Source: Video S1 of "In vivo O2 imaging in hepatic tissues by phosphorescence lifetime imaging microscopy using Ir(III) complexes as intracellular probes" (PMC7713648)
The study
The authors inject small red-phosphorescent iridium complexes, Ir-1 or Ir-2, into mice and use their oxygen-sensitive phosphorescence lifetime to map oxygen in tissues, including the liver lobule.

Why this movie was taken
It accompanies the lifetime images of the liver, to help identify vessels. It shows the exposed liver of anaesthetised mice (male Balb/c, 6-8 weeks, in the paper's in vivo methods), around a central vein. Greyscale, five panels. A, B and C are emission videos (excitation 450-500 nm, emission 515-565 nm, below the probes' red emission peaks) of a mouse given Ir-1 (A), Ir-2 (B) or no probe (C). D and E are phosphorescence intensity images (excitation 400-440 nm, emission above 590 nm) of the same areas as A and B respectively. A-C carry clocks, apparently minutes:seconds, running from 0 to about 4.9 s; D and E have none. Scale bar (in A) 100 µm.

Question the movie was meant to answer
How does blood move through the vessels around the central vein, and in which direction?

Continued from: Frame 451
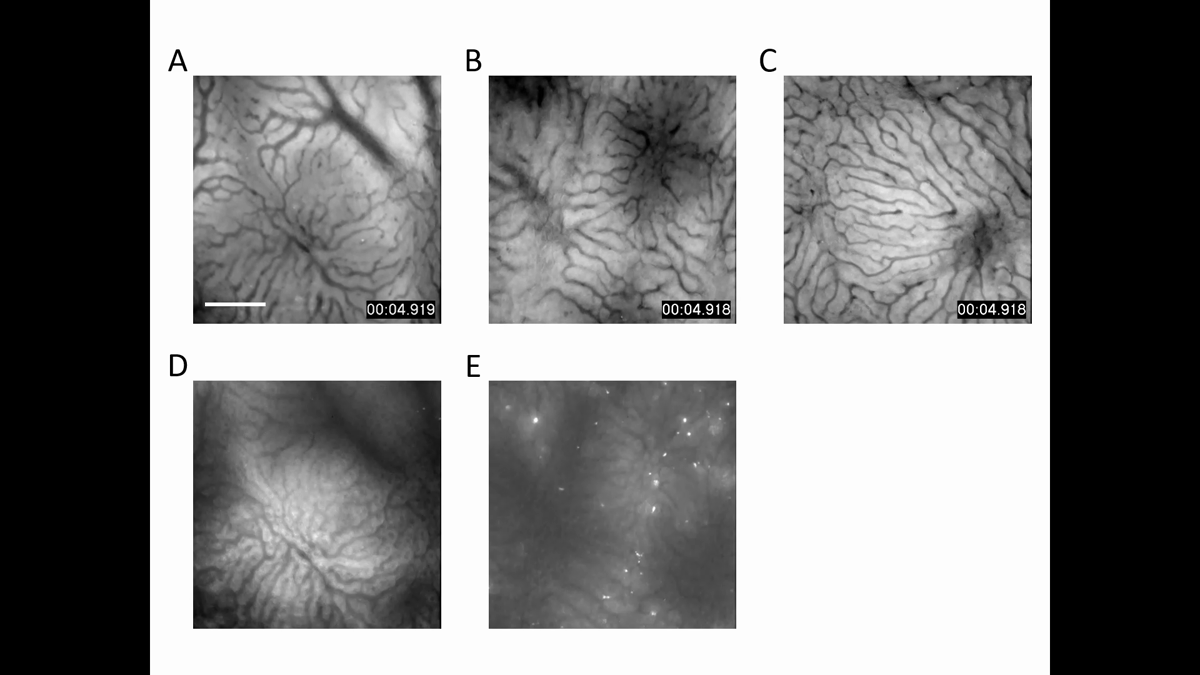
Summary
Liver lobules normally pass mixed portal and arterial blood through sinusoids, between hepatocyte plates, into a central vein. Hepatocytes probably glow by flavin autofluorescence, while blood absorbs light and stays dark. Over 4.9 s, later replayed, the sinusoids kept their routes and calibre, and faint dark and pale bands of blood moved along them: at about 120 µm/s in the probe-free liver, 60 µm/s in the Ir-2 liver and 30 µm/s in the Ir-1 liver.

Single sinusoids carried blood unevenly. In the Ir-2 liver, a sinusoid arching into the dark hub was pale upstream, with a creeping bead, until red cells filled it by about 2.5 s; the pale stretch ahead reached the hub by about 3.8 s. In the probe-free liver, a pale stretch entered a radial sinusoid near 3.0 s, and the dark column behind it advanced more than 100 µm toward the hub by 4.9 s.

Tissue also moved. The Ir-2 trunk and plates, and the probe-free hub with its fixed speck, went in and out of focus about every 0.47 s. This could be breathing near 127 per minute or an aliased heartbeat near 470. The Ir-1 liver was disturbed about every 0.8 s, which suits breathing.

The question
Largely answered: blood drains inward. In the probe-free liver, 23 of 27 sinusoid stretches with consistent motion carried blood toward the hub; most exceptions lie on the far side of the field, where flow spreads into neighbouring tissue. In the Ir-2 liver, blood left the left trunk on both sides, and sinusoids beside the dark hub flowed into it, making the trunk a probable portal inlet and the hub the central vein. In the Ir-1 liver, 10 of 14 stretches ran to the central trunk, and those near the wide vessel ran away from it, so it is a probable portal venule. This liver's evidence is weakest: motion is slow, many channels were unreadable and the tissue shifted. Flow inside the large vessels could not be read reliably at ten images a second, and the stills show none.

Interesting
1. Red cells pile up behind pale stretches that slow and then speed up, in one probe-free and one Ir-2 sinusoid, while neighbouring channels flow freely. Leukocytes squeezing through could explain both; plasma gaps alone could too. The movement is clear, its cause uncertain. Image labelled red cells, plasma and leukocytes at 100 frames/s or more.

2. Tissue around the Ir-2 and probe-free hubs is darker than the surrounding plates. Pericentral hypoxia could leave flavins more reduced and so less fluorescent, but blood in a deeper central vein could simply absorb light. The halo is clear; its cause is uncertain. Compare flavin and NAD(P)H signals while changing inspired oxygen, then image after flushing out the blood.

3. Ir-2 phosphoresces from scattered bright spots, several near the hub and in a loose line beyond it. They could be Kupffer cells, lipid-rich stellate cells or probe aggregates. The spots are clear, their identity unknown. Co-label F4/80 and lipid or vitamin A, check a probe-free liver in the same channel, and measure spot lifetimes.

